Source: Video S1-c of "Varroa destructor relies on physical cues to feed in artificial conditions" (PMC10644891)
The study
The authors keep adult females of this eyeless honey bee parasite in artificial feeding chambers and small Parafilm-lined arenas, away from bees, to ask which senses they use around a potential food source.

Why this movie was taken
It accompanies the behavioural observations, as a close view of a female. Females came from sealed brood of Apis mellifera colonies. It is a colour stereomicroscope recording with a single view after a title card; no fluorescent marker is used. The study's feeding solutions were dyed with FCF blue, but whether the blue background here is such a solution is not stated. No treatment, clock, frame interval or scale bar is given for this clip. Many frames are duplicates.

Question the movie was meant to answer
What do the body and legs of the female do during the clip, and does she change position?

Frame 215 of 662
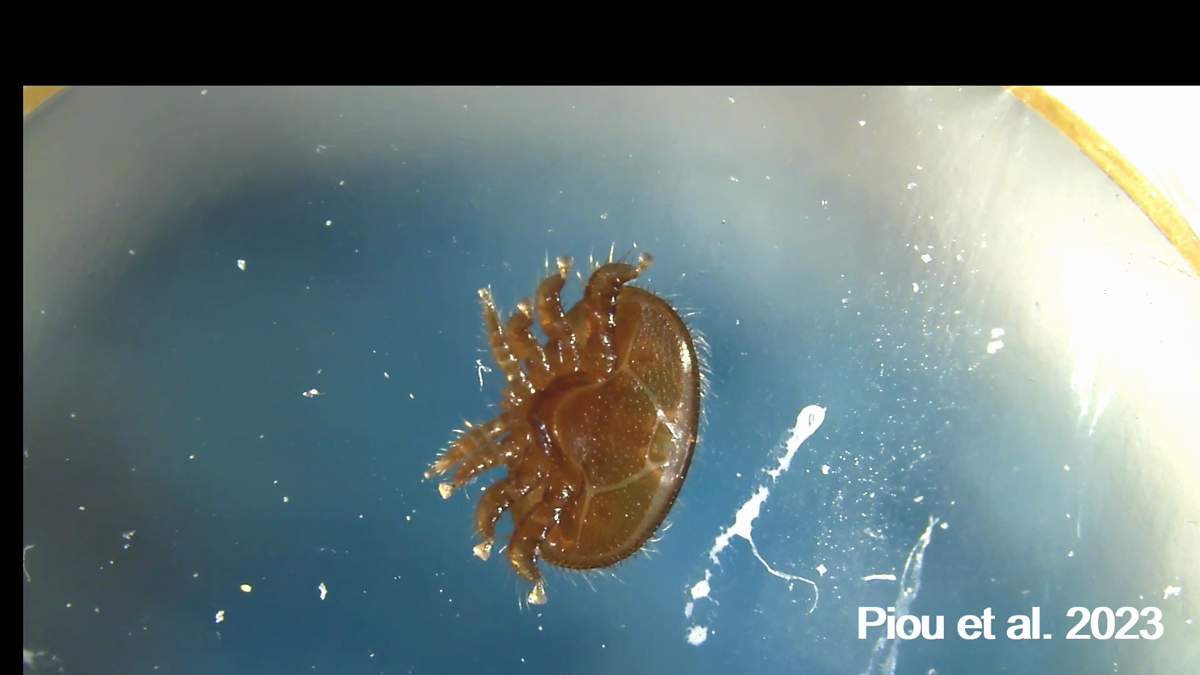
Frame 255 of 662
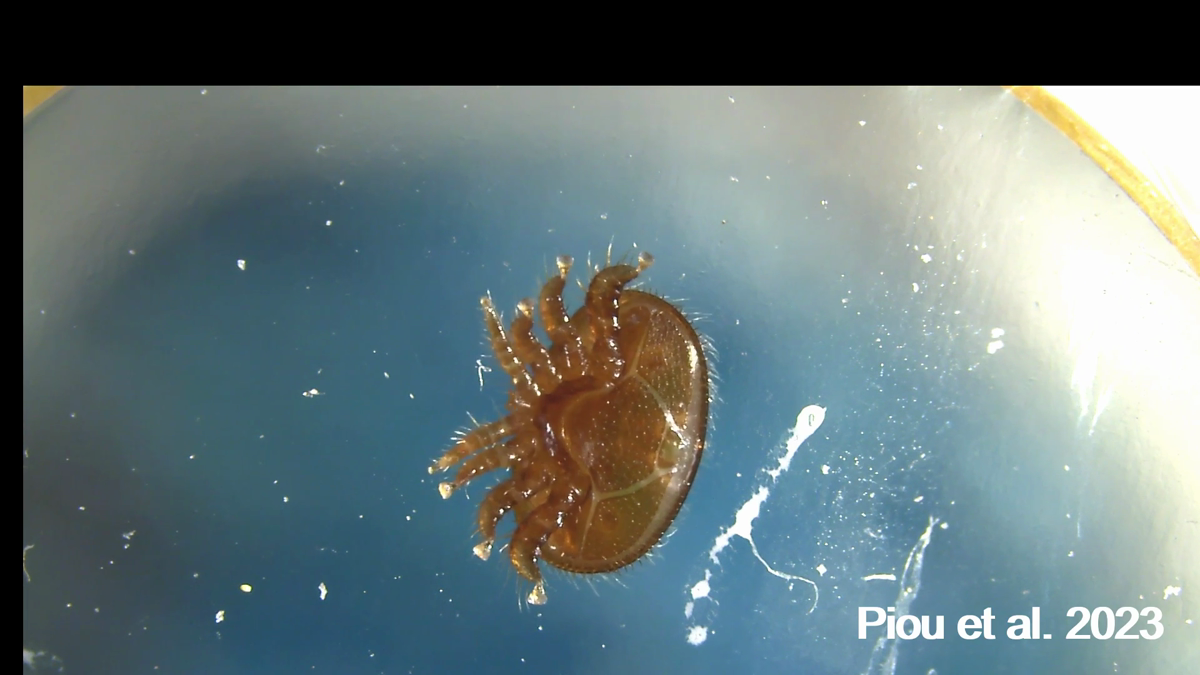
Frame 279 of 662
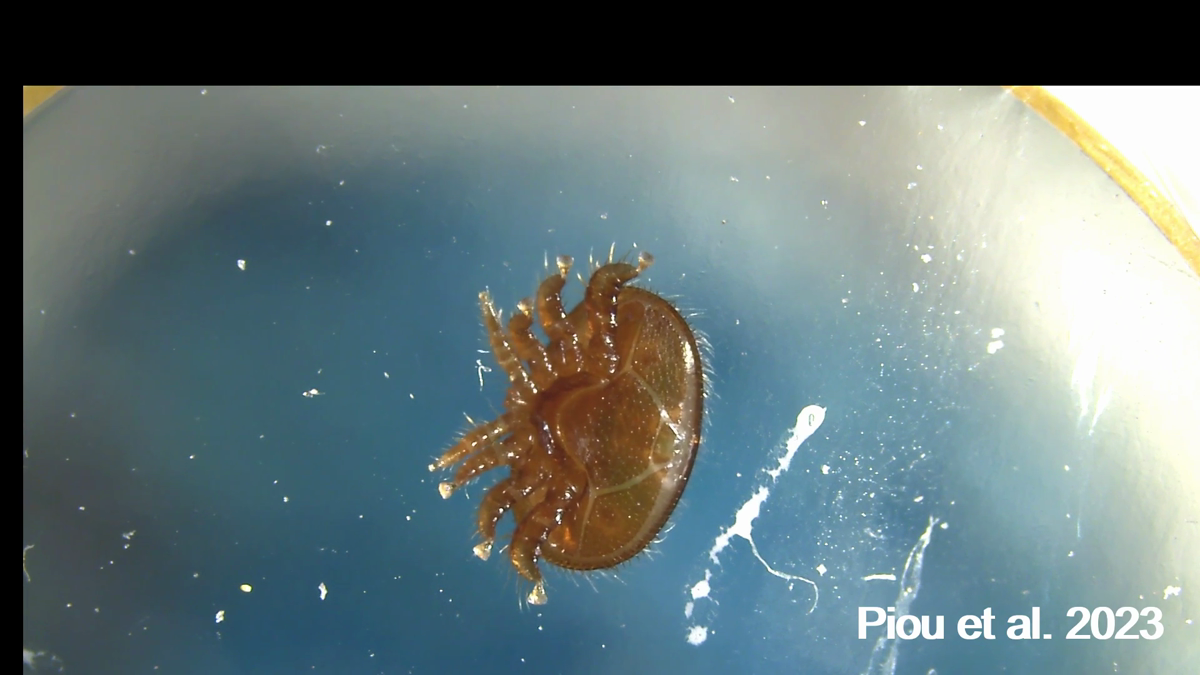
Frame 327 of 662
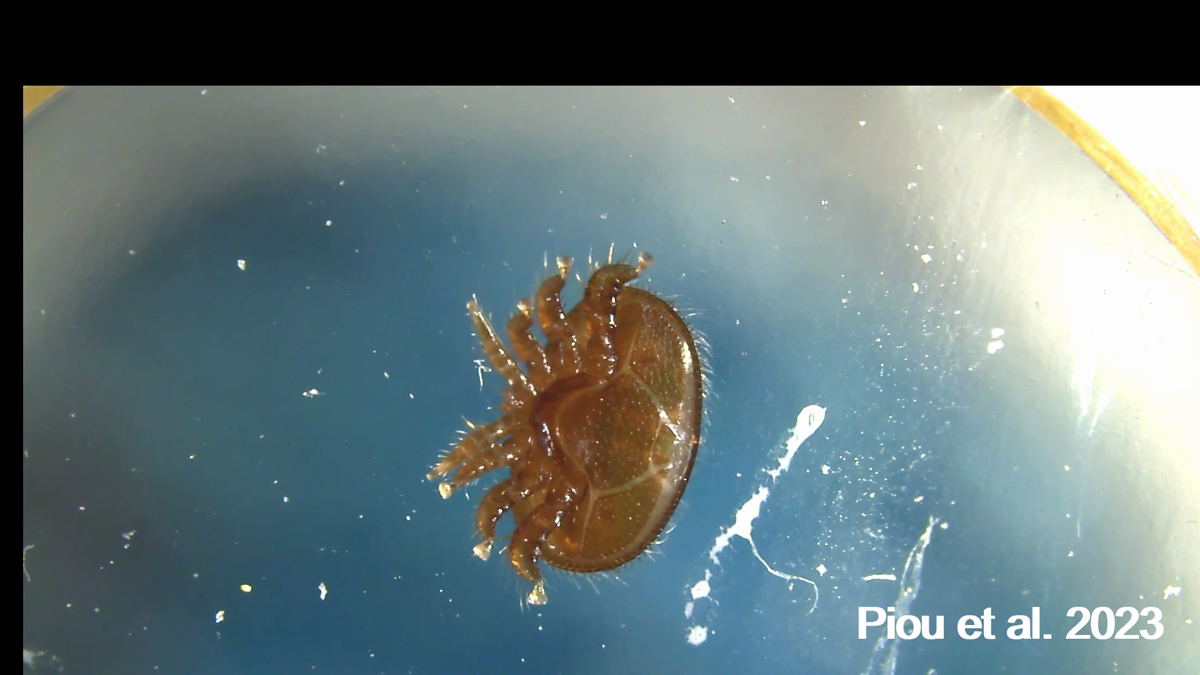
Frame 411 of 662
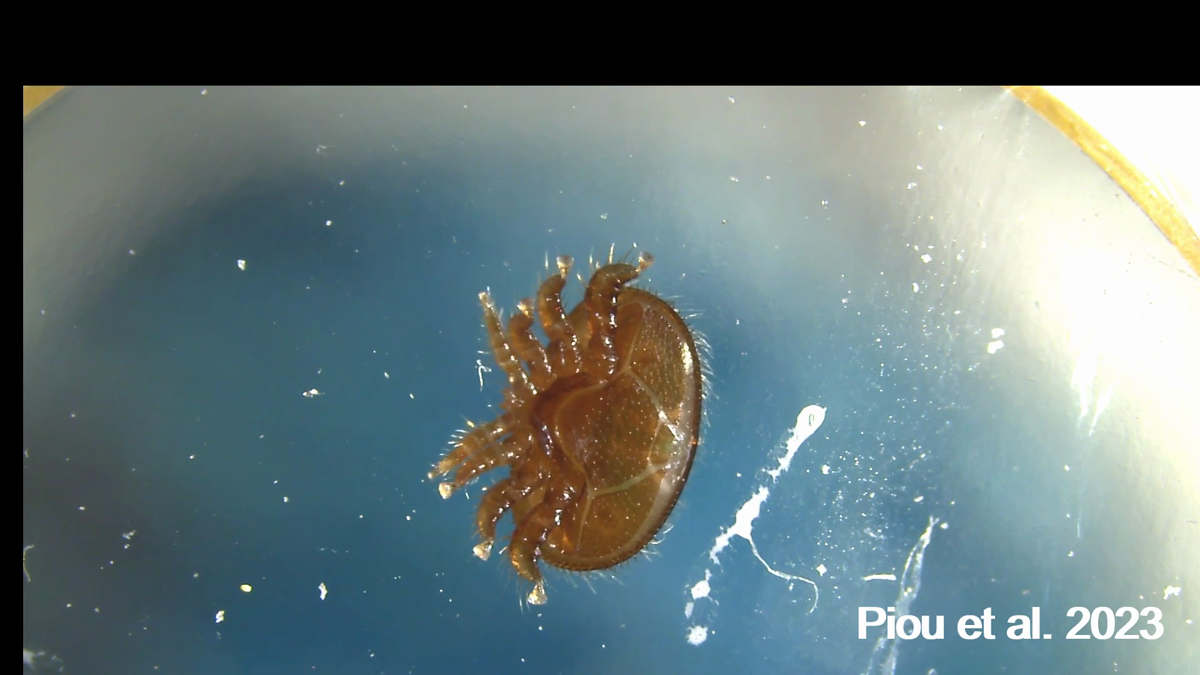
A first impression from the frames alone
Jolts may come in pairs: gaps alternate short and long throughout. The notes call the pulse irregular, but the gaps between the recorded peaks (217, 255, 281, 329, 363, 413, 449, 517, 553, 611, 645) are 38, 26, 48, 34, 50, 36, 68, 36, 58 and 34 frames. They alternate long-short without a break: every gap in a long position (38-68) exceeds every gap in a short position (26-36). If the order were random, complete separation by alternate position would arise in about 1 in 126 arrangements. This was noticed afterwards in one animal, so it is a hypothesis. The short gaps are nearly constant after the first, while the long gaps tend to lengthen. That would fit a doublet-producing motor rhythm, or two alternating phases of one cycle, better than random twitching. The slow easing just after she appears could be the tail of an unseen earlier jolt, but its timing is unknown.

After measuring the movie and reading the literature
A film cut was counted as a jolt
In one Varroa mite film, one of the eleven "twitches" said to come in an unbroken short-long rhythm is a cut in the video, and the few true gaps that remain are too few to tell such a rhythm from chance.

What cannot be tested comes first. Pairing of jolts needs long, uncut, time-stamped recordings of many females. Here there is one short ventral clip of one female without frame times.

Varroa females standing still give brief body jolts, which the source paper calls pulsating. The first reader saw gaps between eleven events run long, short, long, short without a break.

Ten of the eleven events are real. Motion peaks over the mite without a background peak, over two to four kept samples.

The eleventh, at frame 517, is not a jolt. The mite is displaced in one sample and stays there. The still scene shifts too: 87 static specks move by a median of 0.14 px along x, against at most about 0.04 px at the twelve other boundaries. The difference picture shows specks and debris displaced, and the frame-distance map splits into two blocks. The best reading is an editing cut; the missing time is unknown. A brief step at 431 shows no such shift and looks like a compression refresh.

That leaves 8 of 10 gaps: six continuous, two after the cut. All eight still fit long-short, which counts against my reading. But six gaps alternate by chance in 1 of 10 orders and the pooled figure is 0.057, before allowing for the pattern having been noticed afterwards. The pattern also depends on choices: 449 is weak, and a movement at 653 of similar strength would break it. The event at 645 includes a foreleg extension and body turn, so it may be a change of stance (inference).

In the lateral clip, complete alternation fails in 22 of 24 detector settings, including all at the main clip's 4-5 MAD threshold. It appears in 2, at 8 MAD, where a clear jolt at 455 is lost. In the dorsal clip it appears in 0 of 17 settings, with only four to six gaps.

The paper reports and plots pulse frequency, 22.9 per minute on the bubble, not interval order in the passages read. Figures 2, S1 and S2 do not show timing. The 2023 vibration study names jolting as known and measures intervals for walking. The original jolting paper was not found.

Conclusion, for this one clip: the jolts are real and already reported; the unbroken ten-gap alternation includes a film cut; a doublet rhythm is unsupported but not excluded. Intervals should not be measured across frame 517.

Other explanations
1. Doublet or two-phase motor rhythm (about 7%). For: 8 of 8 valid gaps fit; 2 of 24 lateral settings fit. Against: chance 0.06-0.10 before post-hoc choice; depends on threshold and on treating 653 as part of 645; peak size marks no consistent first or second member (255>281 and 413>449, but 329/331<363 and 611<645); 22 of 24 lateral and 17 of 17 dorsal settings fail. No test of a motor mechanism exists in these films.

2. 517 is a real fast jolt to a new posture (under 2%). Against: static specks shift only there.

3. 517 is a video re-encoding step without a cut (about 3%). Step 431, 250 frames after the footage starts, does look like one: a brief background step without speck shift. At 517 specks shift and the mite's posture changes lastingly. A small knock to the stage at 517, which would leave time continuous, is a variant; the mite's jump of about 3 px against 0.14 px of scene shift argues against it.

4. Clustered bursts without strict pairs: compatible with the best explanation and not separately weighed. Lateral gaps range 6-68 frames at 5-7 MAD without merging, but this depends on merging rules.

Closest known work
PMC10644891 (opened in passages; figures 2, 6, S1, S2 viewed): same behaviour and clip; gives frequency per minute by zone, not interval order.

PMC10290145 (Hall, Bencsik and Newton 2023; opened in passages): nearest other paper. Accelerometer study of Varroa walking; it calls 'jolting' a separate, generally stronger mite vibration already characterised by the group. It analyses intervals for walking pulses (mode 0.04-0.08 s), not the order of jolts in the passages read.

The earlier jolting paper (Hall et al. 2022) did not come up in six searches and was not read, so whether it reports jolt intervals is unknown.

Left as new: nothing biological. Only the technical point that clip S1-c appears to contain a cut at frame 517.

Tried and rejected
- Looped footage: lagged frame distances found no repeat.
- Frozen frames: no zero differences in the live footage among kept frames; only every second file frame is available, so timing is good to about 2 frames and duplicates between kept frames cannot be seen.
- Timing by onset, peak or centroid: same order of the eight gaps.
- Twitches near 195 and 487-489: both under 3 MAD; 195 coincides with a background step.
- 431 as a jolt: transient background step, no speck shift.
- True seconds: no original file or timestamps found.
- Threshold and merging sweep in the other clips: 2 of 24 lateral settings went against my reading.
- Similar cut check in the other clips, by background step only: largest at 349 (dorsal) and at 509 (lateral), both beside mite movements, so a cut there is neither shown nor excluded.

